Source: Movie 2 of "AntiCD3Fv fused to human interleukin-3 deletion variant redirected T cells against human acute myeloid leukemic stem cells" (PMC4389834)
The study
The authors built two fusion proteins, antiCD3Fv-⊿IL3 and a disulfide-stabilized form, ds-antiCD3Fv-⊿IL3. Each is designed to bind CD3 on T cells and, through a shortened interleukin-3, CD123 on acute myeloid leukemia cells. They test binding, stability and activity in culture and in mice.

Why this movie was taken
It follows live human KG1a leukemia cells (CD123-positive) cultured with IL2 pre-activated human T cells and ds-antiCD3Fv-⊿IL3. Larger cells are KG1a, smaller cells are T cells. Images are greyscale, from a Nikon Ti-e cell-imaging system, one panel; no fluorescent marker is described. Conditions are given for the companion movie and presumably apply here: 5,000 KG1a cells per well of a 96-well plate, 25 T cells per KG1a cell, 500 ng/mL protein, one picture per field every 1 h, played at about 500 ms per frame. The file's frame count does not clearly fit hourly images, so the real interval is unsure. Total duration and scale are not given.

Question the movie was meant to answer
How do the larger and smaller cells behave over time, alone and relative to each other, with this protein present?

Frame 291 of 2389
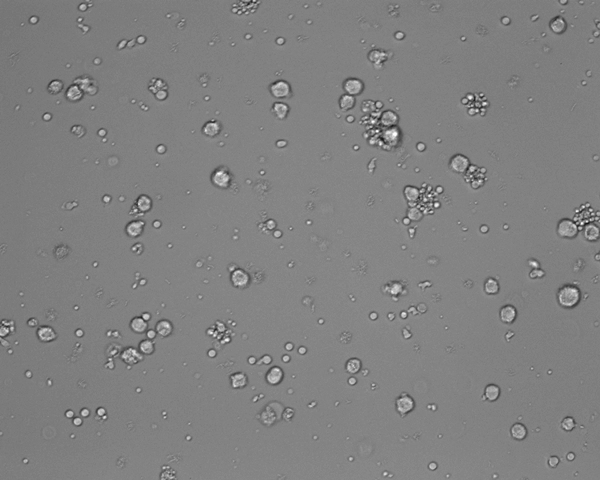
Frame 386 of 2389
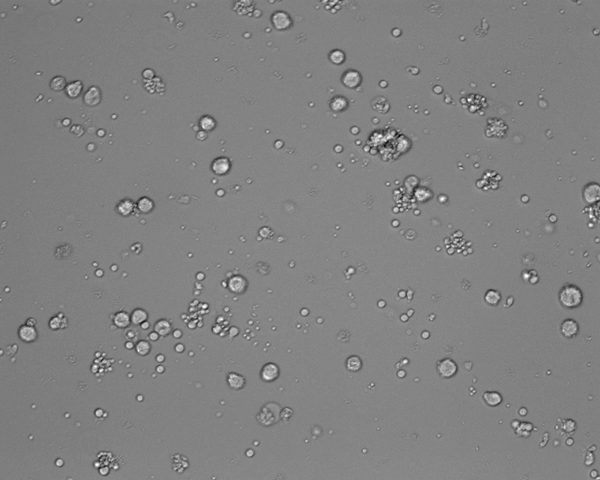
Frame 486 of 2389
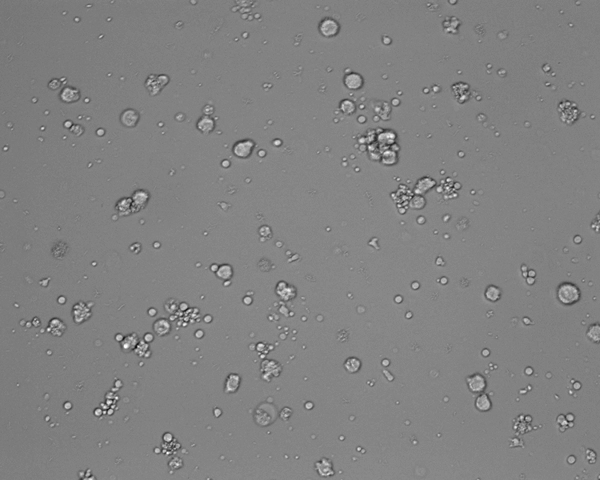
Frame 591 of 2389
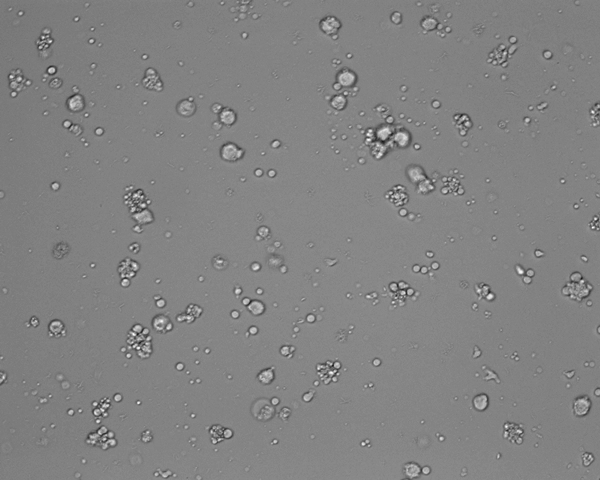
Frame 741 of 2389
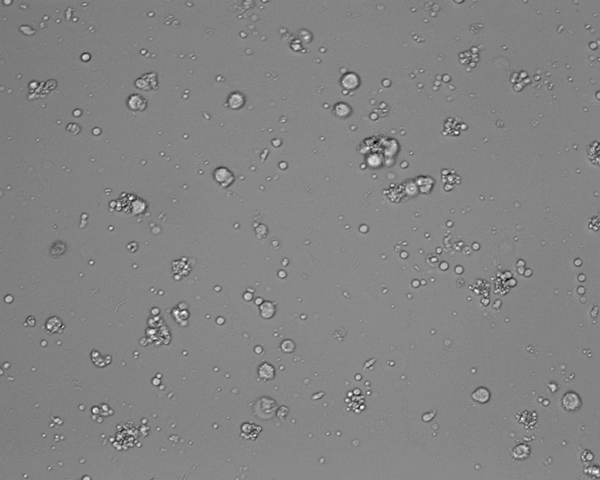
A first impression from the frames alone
One KG1a cell seems to hold the same site, round and undivided, for nearly the whole movie. Seen: nearly every sheet image from about frame 204 to 2251 has a smooth, round large cell at almost the same place, while many others drift, deform or fragment. A neighbour close below it looks round at about 883 and is a bleb mass by 951, without visible effect on the survivor. It loses its smooth outline only by about 2308. Inference: if this is one cell, it was unusually adherent, and was poorly engaged, low in CD123 or resistant to hits. Its eventual change makes delay likelier than permanent resistance. The notes treat it only as a late survivor. Replacement by another cell between images is possible.

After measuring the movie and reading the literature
One leukemia cell simply dies later than most
One leukemia cell stays round, undivided and nearly still through more than 40 hourly pictures while most of its neighbours disappear or break up, then breaks up itself; one such late survivor is about what the overall loss of cells would predict, and why it was this cell is untested.

Why this cell lasted cannot be tested here: there is no marker for CD123 or death, contacts are seen once an hour, and no movie without the protein exists.

What can be seen is clear. The file holds 48 distinct images, about 48 h at the stated hourly interval. One round cell is followed from image 4, probably image 2, to image 45. Its steps are about 3 px, while the nearest other round cell is at least 32 px away from image 13 on. Replacement is therefore very unlikely then, and less firmly excluded earlier. It keeps its size and does not visibly divide. It drifts about as dead clumps do, so it is not shown to be specially anchored. Its outline breaks up between images 45 and 46 (frame 2253).

This is 1 cell of about 25. Is it exceptional? Round large cells fall from 28 to 2. Refitted without this cell, the decline predicts 0.75-1.4 round cells at image 45, a 53-76% chance of at least one. A lone survivor is thus ordinary on this measure. The measure is imperfect: it counts cells in a field, not deaths in a followed group, and automatic links often fail.

I first favoured few T-cell contacts as the reason. A like-for-like recount weakens that. Late on, small round objects were next to this cell in 1 of 15 images, against 17 of 32 cell-images for others. In images 2-15, when most cells were lost, it was 5 of 14 against 61 of 224, so no deficit; a wider gap even reverses the early result. A stricter size threshold favours low contact (1 of 44 against 55 of 335). These values repeat the same cells and may include fragments. Low contact remains possible but undemonstrated. So do low CD123 and resistance to hits; about a quarter of KG1a fall outside the positive binding gate. The dark-centred object attached before break-up may or may not be a T cell.

In Movie 1, two cells picked by eye keep their place until about images 27 and 37; neither lasts as long.

The paper reports recruitment, lysis and bulk killing, and its stills show this cell without comment. The nearest paper opened, PMC8410835, already reports that targets often survive single contacts and survive more when killer cells are sparse. What is left is one uncontrolled example: a correct observation of low interest.

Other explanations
1. Low CD123 or resistance to hits (about 20% as main cause). For: 75.8% of KG1a lie in this protein's positive gate, and early contact was not lower than for others. Against: one shifted, overlapping peak rather than a clear negative group; the cell breaks up. Untested, not excluded.
2. Unusual adherence (about 10%). For: late steps median 2.2 v 6.7 px, the latter inflated by wrong links. Against: dead clumps follow similar field drift; a passive cell suffices.
3. Different cells passing through: very unlikely for images 13-45, unlikely for images 4-12.
4. Already dead while round: under 5%; texture changes hourly and it later blebs.
5. Final break-up by culture stress, not T-cell killing: about 30%. A dark-centred object docks by image 41, about 5 h before, but its identity is unknown. Blank KG1a showed about 2% apoptosis in a different assay.
These are not all mutually exclusive, so the figures need not sum to 100%.

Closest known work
Nearest: PMC8410835 (passages opened). Same: many individual CTL contacts are followed by target survival (60-70% in MEC-1/OVA and BLM), and targets survive when CTL density is low. Differs: TCR rather than bispecific recognition, mostly solid-tumour targets, reporters and minute-scale imaging. Left as new: only one uncontrolled KG1a example.
PMC7386628 (passages opened): simulated heterogeneous, delayed killing; says contact times of killed and surviving targets are needed, which this movie lacks.
PMC7793284 (abstract only): more contacts raise death probability.
PMC3923750 (abstract only): immobilized targets were readily killed, against stillness being protective.
PMC4389834: source, opened.

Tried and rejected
Cell replacement. Repeated frames as the cause of stillness. Growth without division. Exceptional survival: not needed, even after removing the focal cell from the fit. My own earlier claim that low contact explains the delay: narrowed, since it depends on time window, gap and size threshold. My earlier contact comparison set fractions against means; a check replaces it. Literature searches in checks gave no report of this exact case among the results shown.

